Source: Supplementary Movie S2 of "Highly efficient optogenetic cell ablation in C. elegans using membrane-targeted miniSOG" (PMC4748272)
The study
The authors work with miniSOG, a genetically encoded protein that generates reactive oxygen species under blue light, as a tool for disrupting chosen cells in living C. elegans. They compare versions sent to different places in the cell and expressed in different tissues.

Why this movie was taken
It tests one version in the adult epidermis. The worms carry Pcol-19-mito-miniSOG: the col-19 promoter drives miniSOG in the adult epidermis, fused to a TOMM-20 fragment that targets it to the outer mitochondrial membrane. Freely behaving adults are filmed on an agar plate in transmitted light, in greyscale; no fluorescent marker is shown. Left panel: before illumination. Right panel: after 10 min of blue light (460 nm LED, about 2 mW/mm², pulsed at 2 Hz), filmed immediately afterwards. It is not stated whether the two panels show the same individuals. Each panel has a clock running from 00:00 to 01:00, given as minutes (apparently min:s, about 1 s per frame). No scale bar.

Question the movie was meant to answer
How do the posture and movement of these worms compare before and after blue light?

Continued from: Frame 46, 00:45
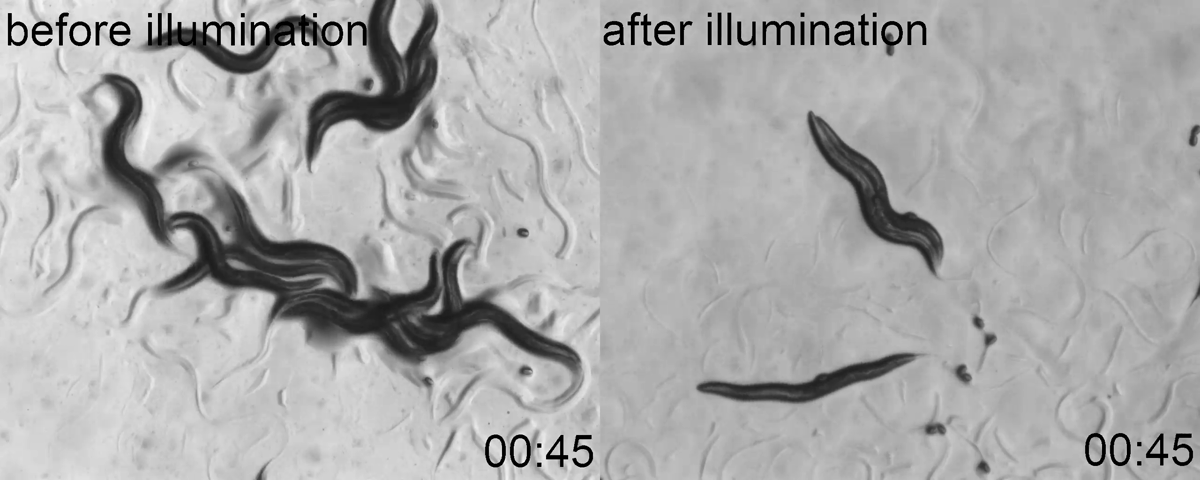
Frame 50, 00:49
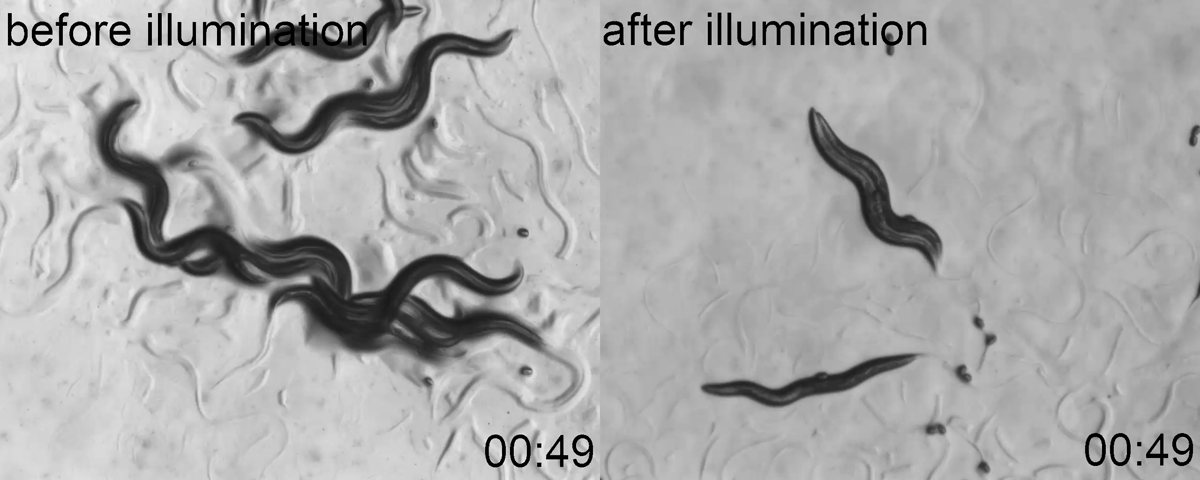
Before light, the motor circuits keep bending and driving neighbouring bodies independently. In the upper-right group, the lower end pushes out from 00:47, curls upward at 00:48 and then adds a full S-bend, while an opposite end extends outward too. Parallel bodies between them now favour two worms sliding past each other. The left-hand worm reaches out at 00:46, then withdraws and curls that end while another worm passes beneath its tail and turns up beside it. On the opposite side, an upright end sweeps outward into a deep S-bend within about three seconds, and the lower-right worm's trailing end vacates its hooked groove.

After light, the single worm sends a second backward wave: the bend that formed near its egg travels toward the head, from about half to a third of body length by 00:49, and deepens as it goes. Its head end draws in by only 1-2% of a body length. Travel with growing depth means active, sequential muscle contraction, yet the small bend wins almost no thrust. The pair holds its deepest bends so far, which creep slightly tailward, and the heads gain only about 1%.

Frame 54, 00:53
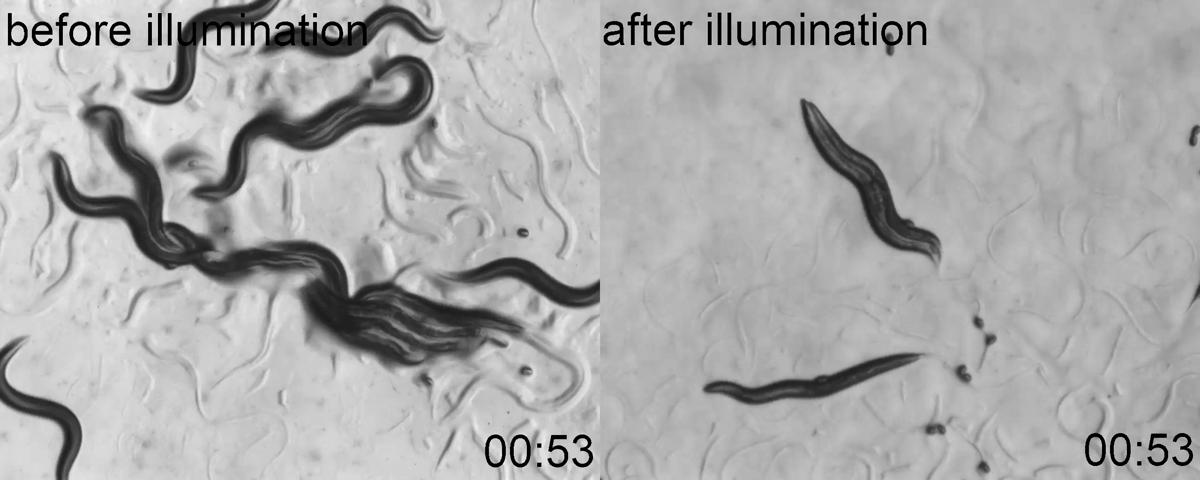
Before light, the motor circuit keeps turning head bends into travel. The lower-right worm re-aims its leading end at 00:50 and has pulled clear of the group by 00:53, carrying its bend with little slip. On the opposite side, one worm runs outward and adds a full S-bend, while its neighbour extends until about 00:51 and then curls its end back. In the upper-right group, one leading end hooks and extends downward as another end folds into a hairpin. A newcomer enters at the lower left and another end pushes in from the upper edge, each bending strongly within about a second.

After light, the pair makes one of its clearest advances: from about 00:51 its bends slide further tailward and flatten, and both heads move forward by roughly 5% of a body length. Bends that stay nearly in place on the agar while the bodies pass through them are slow crawling, so some muscle force reaches the surface. The single worm's bend continues toward the head, to about a fifth of the way back by 00:53, weakening on the way. The wave travels, but it is too shallow and slow to propel the worm.

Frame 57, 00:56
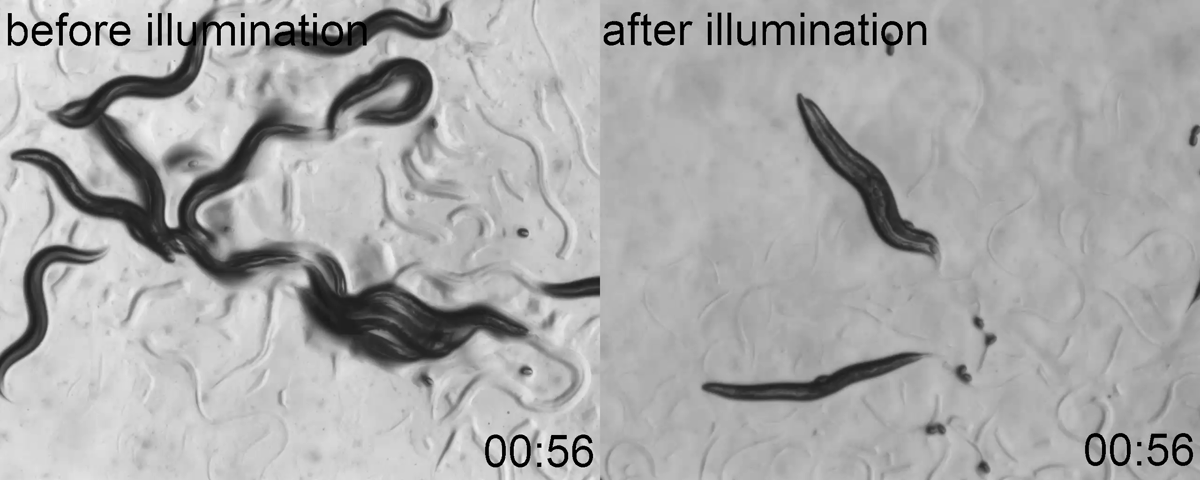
Before light, the motor circuits keep joining steering to travel as worms meet. The worm at the lower-left edge drives its leading end upward until 00:55, then bends it sharply toward the group while its hind body follows the same curve. The upper worm runs into a neighbour's end and by 00:56 hooks its own end beside it, a response that probably involves touch. The downward-running worm threads into the middle group, and behind it a thin, tail-like end separates from the hairpin, so these are two worms, one leaving and one still coiled.

After light, the single worm's bend runs out near its head by about 00:55, leaving the body nearly straight. That bend took roughly twelve seconds to pass from midbody to the front, where worms before light send bends on within a second or two. A weaker bend follows behind it, and the worm drifts tail-first by about 1-2% of a body length, the direction a backward wave should push. The pair straightens a little more as its bends move tailward, and the heads gain another 2-3%. Muscles in both therefore still contract in sequence, but weakly and slowly; drive and force transfer remain inseparable here.

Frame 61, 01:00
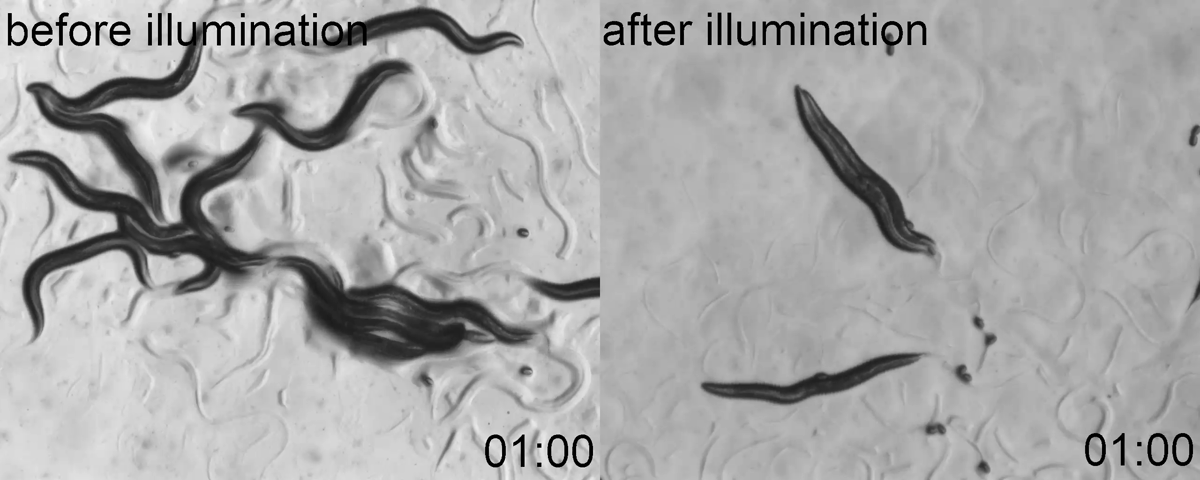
Before light, the motor circuit turns a deep bend into renewed forward travel. The hairpin worm pushes its leading end out at 00:57, re-aims it, then meets its neighbour's tail at 00:59 and hooks across it by 01:00. Its body feeds through the same curves, leaving an empty loop in the agar, which supports the two-worm reading. The lower-left worm threads into the middle group, and a pointed end emerges beneath it and curls within about two seconds.

After light, the pair ends on its steadiest headfirst creep, gaining about 3% of a body length as its hind bend nears the tails. A small egg-like body lying against it since the start, first near midbody, is now close to the tails, confirming that the bodies have slid past it. The single worm makes another shallow bend from about 00:59 with its ends nearly fixed. Over the minute, the pair has crept about a quarter of a body length and the single worm only about 3%, tail-first. Epidermal mitochondrial damage therefore probably leaves waves weak and slow without abolishing them. Lost muscle attachment, altered body pressure, disturbed neuromuscular signalling or light alone cannot be separated here.

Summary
Motor neurons drive alternating contractions of dorsal and ventral body-wall muscle. The epidermis neither contracts nor sets the rhythm, but it secretes the cuticle, carries muscle force to it (PMC4351089) and helps maintain body fluid balance. Before light, this system worked fully: adults formed and propagated deep bends and crawled with little slip (00:09), reversed (00:22), made tight turns (00:26-00:32) and left or joined groups throughout.

After light, four animals could be followed: two lying flank to flank, one alone, and one at the edge. Bodies were straighter, but waves did not stop. The pair passed shared bends slowly tailward and crept headfirst by about a quarter of a body length, mostly after 00:36. The single worm sent two slow, shallow bends toward its head (00:17-00:26 and 00:43-00:55), the backward pattern, and drifted only about 3% tail-first. It almost certainly laid an egg at 00:10-00:11. The edge worm backed in from about 00:10, hooked its tail strongly and left forward by 00:38. Oxidative damage to epidermal mitochondria probably weakened and slowed locomotion without abolishing muscle activity.

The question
The movie answers the descriptive question clearly for the worms in view, but only partly answers why they differ. Before light, posture is deeply sinuous and worms change heading and travel within seconds, one leaving at roughly a quarter of a body length per second (00:42). After light, bends are shallow and the pair's fastest sustained creep (00:36-01:00) is below 1% per second, some thirtyfold slower. This is severe impairment but not complete paralysis. Few animals are seen, possibly not the same ones as before. This movie alone cannot exclude light or heat effects. In the study's companion movie, worms with untargeted epidermal miniSOG still crawl in deep bends after blue light, which argues against light alone, but the doses are not stated to match. How epidermal damage impairs movement stays open.

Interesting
First, waves still travel after light but hardly propel. A bend took about twelve seconds to go from midbody to the front of the single worm. Muscle could be weakly driven or poorly coupled to cuticle. I am confident about the slow travel, but not its cause. Muscle calcium imaging, with markers for epidermal attachments and muscle, could separate these.

Second, the single worm laid an egg while hardly able to crawl. Its vulval muscles evidently worked, and since egg release in other work needs high internal pressure (PMC12633729), a total loss of pressure is unlikely in that animal. The new egg is clear; the pressure inference is not. Measuring body volume or stiffness, and egg-laying rate, before and after light would test it.

Third, the paired worms bent in register and moved together. Contact could let one drag the other, or each could match its neighbour's wave; light may have hit them unequally. I am confident they are two bodies in step, but not which leads. Separating such pairs, or imaging muscle calcium in both, would tell. Impairment also differs across animals, with the edge worm least affected, which may reflect miniSOG level, dose or starting condition; tracking individuals through graded light, with miniSOG levels and non-transgenic controls, would test this.

